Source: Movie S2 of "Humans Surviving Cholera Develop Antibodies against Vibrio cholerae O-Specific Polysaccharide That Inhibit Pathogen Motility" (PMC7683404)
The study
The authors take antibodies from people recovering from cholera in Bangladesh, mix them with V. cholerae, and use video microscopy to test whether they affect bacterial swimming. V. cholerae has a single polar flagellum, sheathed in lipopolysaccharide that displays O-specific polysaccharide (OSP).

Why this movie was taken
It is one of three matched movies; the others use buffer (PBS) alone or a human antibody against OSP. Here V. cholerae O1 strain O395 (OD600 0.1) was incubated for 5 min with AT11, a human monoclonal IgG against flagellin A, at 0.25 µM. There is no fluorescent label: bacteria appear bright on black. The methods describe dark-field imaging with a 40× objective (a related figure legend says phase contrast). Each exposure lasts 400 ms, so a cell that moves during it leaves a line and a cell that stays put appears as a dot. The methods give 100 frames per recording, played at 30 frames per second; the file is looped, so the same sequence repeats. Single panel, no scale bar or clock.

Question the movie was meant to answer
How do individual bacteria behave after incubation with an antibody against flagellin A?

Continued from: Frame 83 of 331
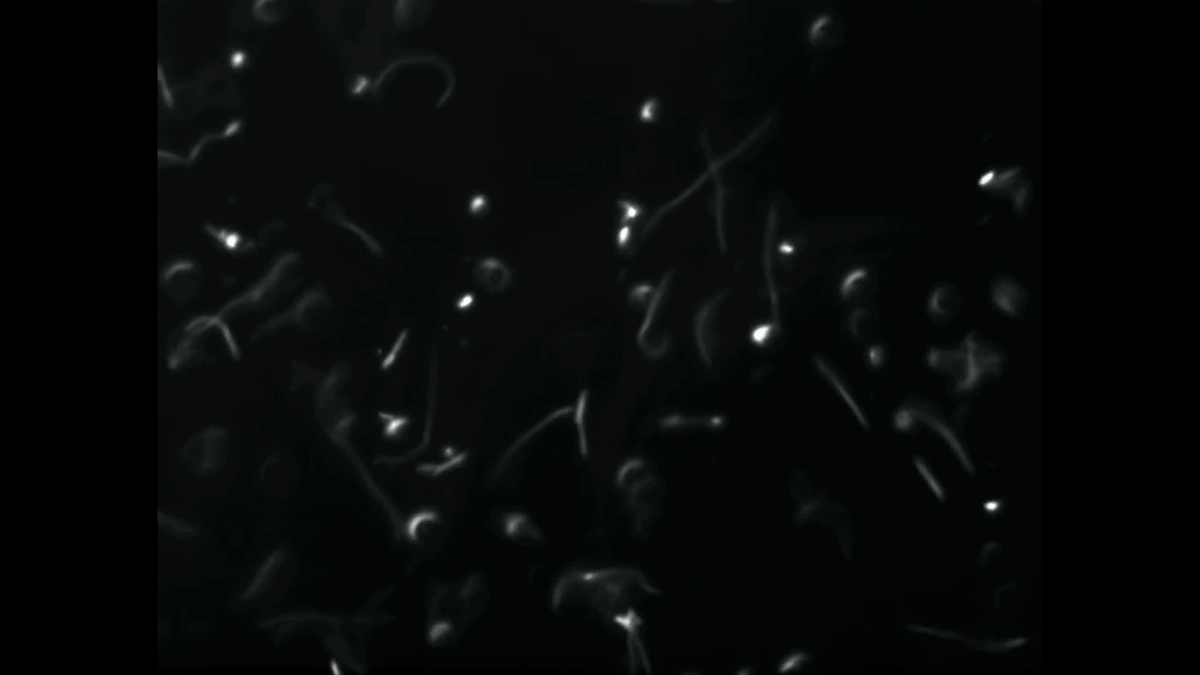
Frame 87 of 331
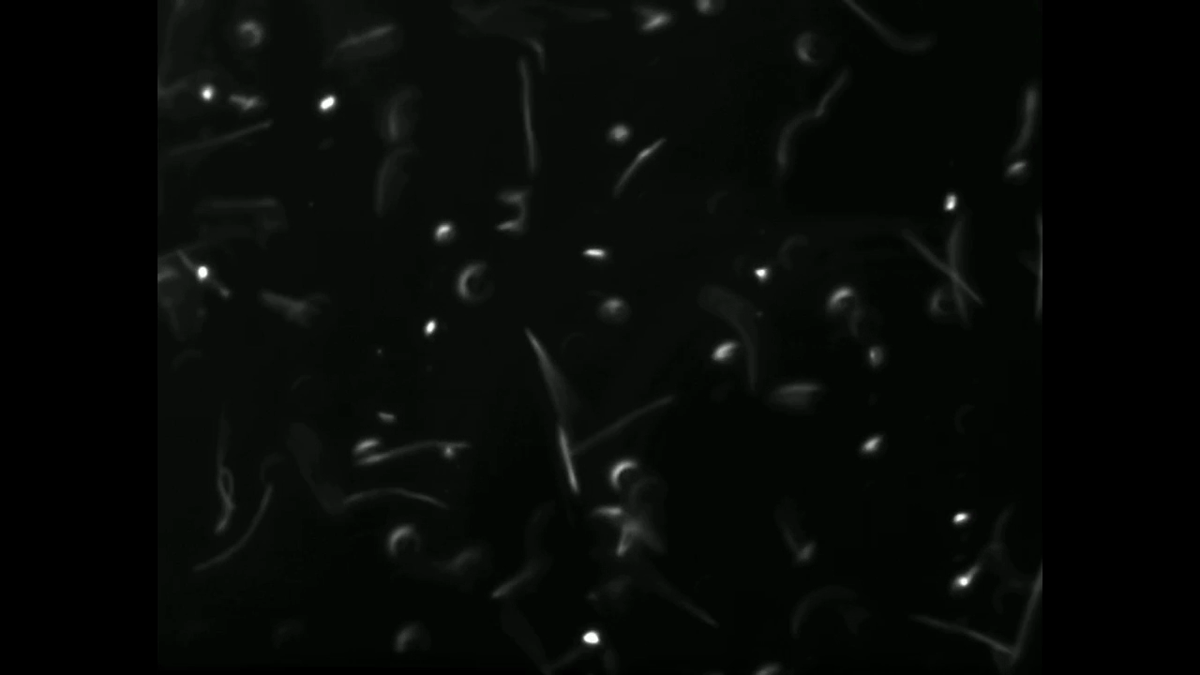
AT11-treated swimmers still generate thrust and change course, and the open encounter near the upper centre ends without a lasting bond. The blurred neighbour separates from the drifting rod over two exposures and is then gone. The rod alone drifts on, turning by roughly a quarter turn, probably passively through Brownian motion or shear.

Just below the centre, the short streak gives way to a branched trace, then to compact spots near a bright drifting cell. They clear, leaving that cell without a companion. If one swimmer made this sequence, it slowed and reoriented repeatedly before leaving, though several cells could contribute. Left of centre, tracks tangle around a drifting crescent for one exposure and clear equally fast.

Near the centre now, a long track blurs and sharpens along its length, as expected for a swimmer changing depth; its side branch may be a reorientation or a second cell. At lower right, a track ends in a new bright spot, whose persistence is untested.

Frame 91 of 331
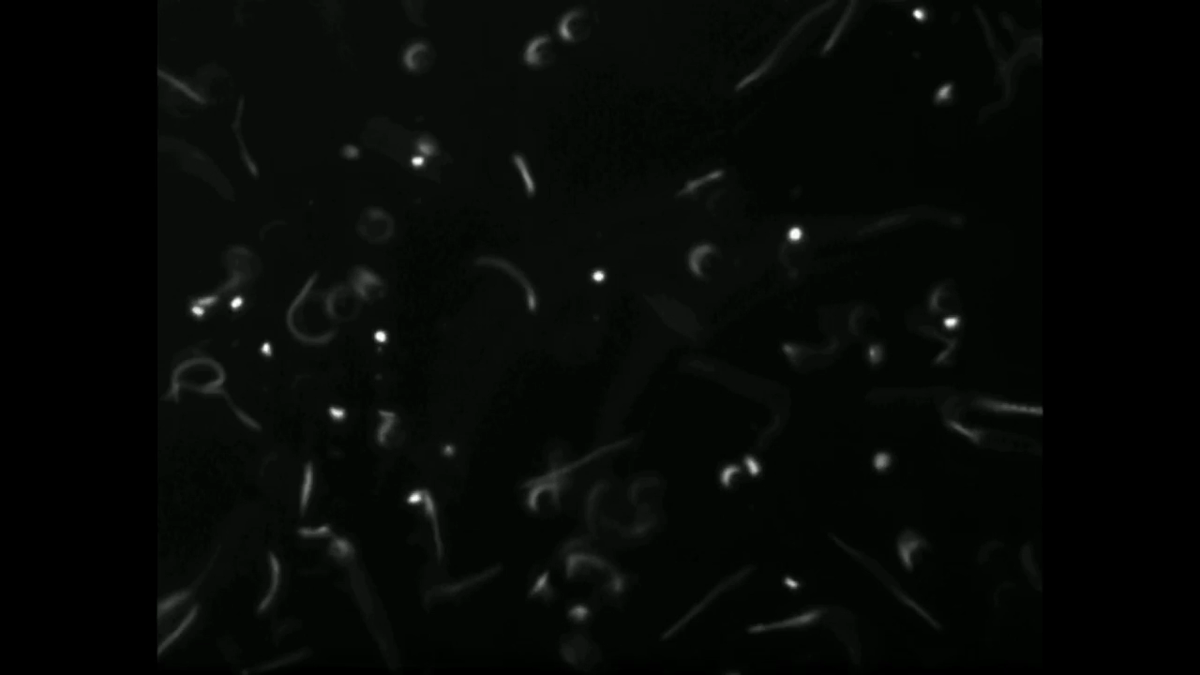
AT11-treated cells swim and turn without visible decline up to the exposure before this one. The bright spot at lower right did not persist: a blurred trace replaced it in the next exposure, so that cell probably slowed only briefly. At upper right, tracks burst around a drifting cell, then cleared and left it alone. Just below the centre, many tracks met beside a drifting crescent and some remained two exposures later, so whether that swimmer lingered, or several crossed, stays unresolved.

The current frame is not the next biological step: every cell and track is back where it stood in the first note, so the recording has restarted. The pass shows 90 exposures, but the drifting cells jump almost twice as far once every nine frames, so about every tenth exposure was left out. The pass therefore spans about 40 s if exposures were back to back, during which propulsion never visibly failed and no clumps grew. Repeats add no independent evidence, and comparing speeds with PBS needs the matched movie.

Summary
*V. cholerae* swims by turning one polar flagellum with a sodium-driven motor. A membrane sheath bearing LPS and OSP covers the filament, so it probably hides FlaA from AT11. From frame 1, many cells traced long paths within one 400 ms exposure, while others were not swimming: most drifted together with the fluid and a few stayed fixed, probably on glass. Swimming continued without visible decline through frame 90, about 40 s of real time if exposures were back to back, since roughly every tenth exposure is missing. Cells turned sharply, as in the V-shaped and long-armed tracks of frame 29, and one drew a smooth S-curve in frame 47. Several apparently slowed or stopped for an exposure or two, then moved off (frames 28–30, 40–42, 65–68). One slow cell swam a full circle in about 6 s (frames 33–47), nearly halted, then probably resumed (frames 51–54). Swimmers often met drifting cells, but followed encounters mostly ended with separation, and no clumps grew. Frame 91 repeats frame 1, holds, and replays, so later passes add no independent evidence.

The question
After AT11, many individual bacteria still swim fast enough to leave long tracks, change direction and apparently resume after brief stops. Frames 1, 29, 47 and 68 show this, and frames 2–90 show no progressive arrest or aggregation. The matched movies make the answer stronger: by the same count, a frame holds about 23 long tracks with AT11, 17 with PBS and fewer than one with anti-OSP antibody. Track lengths are similar with AT11 and PBS, and drifting non-swimmers are present with PBS too. AT11 at this dose therefore does not abolish motility, and nothing here suggests fewer swimmers than in buffer. A small effect on speed or turning is not excluded, because each condition is one field and the PBS background is brighter. A later study also used a flagellin antibody of this clone as a control that does not impair motility [PMC12505965]. Sheath shielding of FlaA fits the result, but the movie does not show whether AT11 bound. An effect slower than the recording would be missed.

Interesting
1. Bright points at track bends (frames 29, 40–42) suggest that swimmers slow when reorienting. In an O395 derivative without antibody, cells run, reverse and flick, and their speed often dips [PMC8478464], so these pauses need no antibody effect. Moderately confident, since crossing cells can mimic bends; high-speed tracking with a labelled sheath, in wild-type and *cheY* mutants, would test it.

2. Non-swimmers coexist with vigorous swimmers from the first frame. Because PBS also has them, AT11 is not needed to explain them; they could be dead, lack a flagellum or have stalled motors. A minority with exposed FlaA that AT11 did stop remains possible. Viability dye, flagellar staining and labelled AT11, compared with an isotype control, would separate these.

3. The slow circling cell (frames 33–54) covers about a third of the length of a typical long track per exposure on its first lap, and its circle does not drift with the fluid, so it probably swims close to glass. In other *V. cholerae* strains, tight orbits come from MshA pili gripping the surface [PMC4624765]; a weak motor or partly impaired flagellum could also explain it. The slow circle is fairly certain, its cause unknown. Tracking near the surface in pilus mutants, with and without AT11, would help.

